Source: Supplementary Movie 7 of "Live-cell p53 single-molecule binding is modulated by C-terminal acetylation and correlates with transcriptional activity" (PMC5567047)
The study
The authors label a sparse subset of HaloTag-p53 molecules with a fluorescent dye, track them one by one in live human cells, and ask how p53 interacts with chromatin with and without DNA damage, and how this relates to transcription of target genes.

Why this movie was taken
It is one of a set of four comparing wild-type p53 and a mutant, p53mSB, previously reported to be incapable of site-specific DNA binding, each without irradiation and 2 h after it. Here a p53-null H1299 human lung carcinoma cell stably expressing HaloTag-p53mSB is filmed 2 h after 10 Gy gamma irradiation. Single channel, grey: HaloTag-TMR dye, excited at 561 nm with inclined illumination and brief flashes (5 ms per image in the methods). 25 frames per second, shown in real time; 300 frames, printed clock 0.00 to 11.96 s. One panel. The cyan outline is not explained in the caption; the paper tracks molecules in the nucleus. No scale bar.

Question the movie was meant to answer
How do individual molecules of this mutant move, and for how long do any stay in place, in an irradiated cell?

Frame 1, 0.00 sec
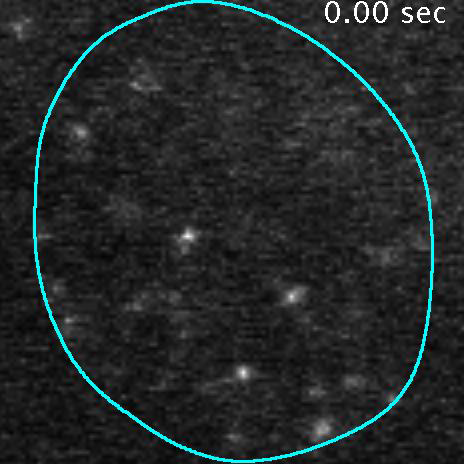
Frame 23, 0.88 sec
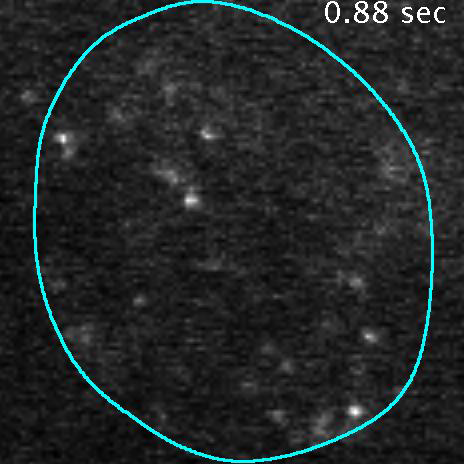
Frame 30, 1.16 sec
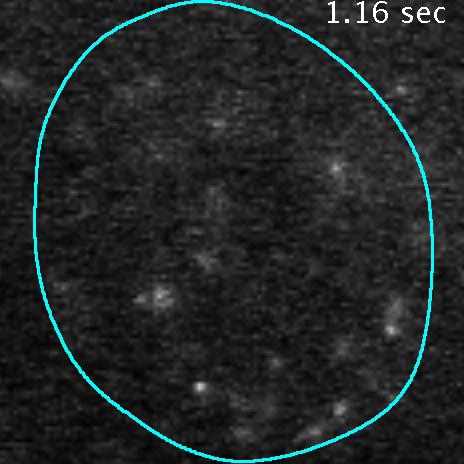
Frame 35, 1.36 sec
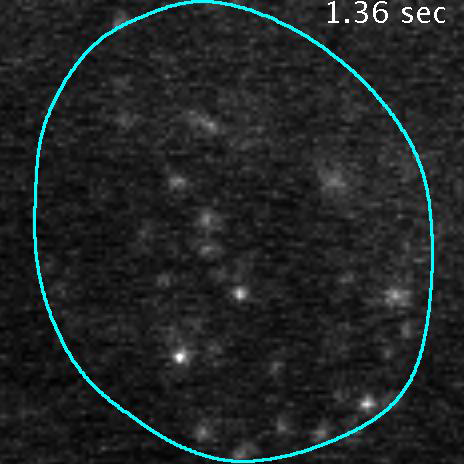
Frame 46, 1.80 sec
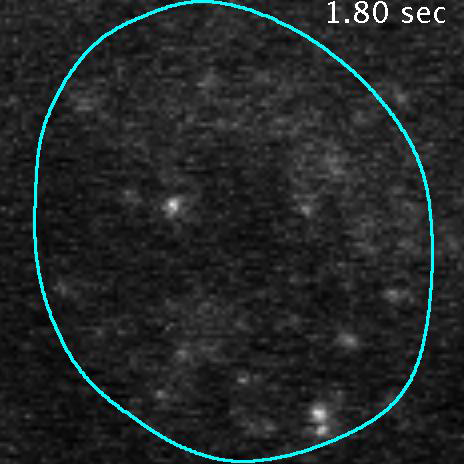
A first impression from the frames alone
A p53mSB signal occupies one rim position for 10.9 s, then is lost and does not return. Seen: a signal lies within about 2-3% of the nucleus's width of one place from 0.00 to 10.88 s, with one two-image gap near 3.2 s and a brief dip near 8.6 s. The place is empty from 10.92 s to the end. Established: TMR blinks, and p53 stays reported in other cells average about 3.5 s even at targets, so one dye on one DNA-bound molecule would be unusual here. Inference: a partner tether, a small multi-label cluster or aggregate, or repeated recapture. The final loss without quick refilling argues against a patch that is always sticky.

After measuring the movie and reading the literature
Mutant p53 signal holds one spot eleven seconds
In one irradiated cell, a fluorescent spot from a p53 mutant that cannot recognise its DNA target sequence stays at one place near the nuclear edge for at least 10.9 seconds and then vanishes between two images; spots lasting 8 seconds or more were also seen in two of three companion movies, and the paper already plots comparable durations.

What cannot be tested comes first. There is no dye-only H1299 movie, no raw photon data and no imaging with long dark intervals, and no formal step or two-centre fit was run. Which molecule this is, what holds it and why it vanishes are therefore inferred.

The observation itself is real, for one site in one cell. Near the lower rim of this nucleus a spot is present from the first image to 10.88 s. It averages 46 grey levels above its surroundings, against about 1-2 (SD 4) afterwards. Five of 273 images fall to near background: a pair at 3.16-3.20 s and three singles. The nucleus does not drift and no images repeat. The spot is there at the start, so 10.9 s is a minimum.

The most likely cause, at about even odds, is one emitter or one complex leaving together. Its integrated brightness lies within the range of other spots and is fairly steady, while width and peak height trade off as small focus shifts would give. It falls to nothing in one image interval without a visible staircase. Several measurements speak against this. Its movement over 1 and 20 images is the largest of nine fitted intervals, its brightness is noisier than most, its volume is about 1.6 times the typical spot, and a phase at 9.4-9.8 s is about 1.4 times brighter. Relay recapture is less likely because gaps lasted at most two images while occupied, yet 27 empty images follow. A dimmer spot moving nearby after the loss could be the released molecule, but such neighbours arise about 5% of the time by chance.

The spot is not exceptional. Two of three measured companion movies hold a fixed spot for 8 s or more: 8.2 s for unirradiated mutant, at least 12 s for irradiated wild type. With one cell per condition nothing can be said about irradiation or genotype. The paper plots mutant residence times to about 8.8 s irradiated and 11.6 s not. This event exceeds the irradiated maximum by about 2 s, but the analysis closes only one-image gaps, so it could have been split.

The kind of event is known. A glucocorticoid receptor with disabled DNA-binding domain keeps a small long-lived bound population, with tethering suggested. What is left as new is one longer event near the rim. Non-p53 dye remains possible: the dye-only control is MCF-7 and shows a few spots beside, not within, the nucleus.

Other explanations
1. Recapture of several molecules at one small place, about 20%. FOR: dips, largest lag-1 and lag-20 displacement of nine intervals, 5-px centre shift near frame 188, bright phase, passers-by. AGAINST: dark gaps of at most 2 frames in 273, then 27 empty frames; it survives only if the place itself ended. Not formally tested.
2. Tetramer or small cluster with two or more dyes, about 15%. FOR: p53 is tetrameric (established); volume 1.6 times the other-spot median; bright phase about 1.4x. AGAINST: sparse labelling (500 pM ligand), no stepwise fall by eye, level before loss no lower than at the start.
3. Dye or particle not attached to p53, at or over the nuclear edge, about 14%. FOR: close to a drawn outline; dye-only MCF-7 control shows a few spots beside the nucleus. AGAINST: none within the nucleus in that control; ordinary brightness; some mobility. The needed dye-only H1299 control was not found.
4. Image artefact (hot pixel, outline compression, repeated frames), about 1%: the signal has a spot shape, moves and vanishes.

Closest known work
Nearest: PMC5567047 (source; opened): same protein, cell line and dye; plots p53mSB residence times to about 8.8 s (irradiated) and 11.6 s (not). What is left as new: one irradiated-cell event of at least 10.9 s near the rim.
PMC5482060 (opened): glucocorticoid receptor with disabled DNA-binding domain keeps a small long-lived bound fraction (0.8% vs 2.6% with corticosterone), thought possibly due to partnering with endogenous receptor; with dexamethasone, DNA-binding-domain-independent tethering is suggested. Same kind of finding, different factor. H1299 is p53-null, so a wild-type p53 partner should be absent (inference).
PMC10575952 (opened): p53-mSB in another cell line has a significantly reduced bound fraction; mutants lacking the C-terminal disordered region show impaired recruitment to dense chromatin. Passages read give no 10-s dwell or rim position.
PMC11301680 (abstract only): TMR switches often between bright and dark states; relevant to the dips.
Morisaki 2014, cited as an earlier p53mSB study, was not returned by the search; not read.

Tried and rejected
Frame duplication: none. Whole-nucleus drift: 0.1 px or less. Staircase bleaching: none by eye; one bright phase, one final loss; no formal step fit. Several distinct centres: not established, not excluded; the centre wanders a few pixels and short-lag displacement is the largest of nine intervals. Unique to the irradiated mutant: rejected, Movies 5 and 6 have spots of 8 s or more. Effect of irradiation or genotype: not testable, one cell per condition. Native pixel size from interpolation pattern: inconclusive, so distances stay in movie pixels. The run-length table uses a 7-px maximum and gap closing and overstates durations, so it served only to find sites; its inside-nucleus flag failed for Movies 4 and 5. A second, fainter fixed signal in this movie (62,288; median 19 levels, present to the end) was not resolved into molecules.

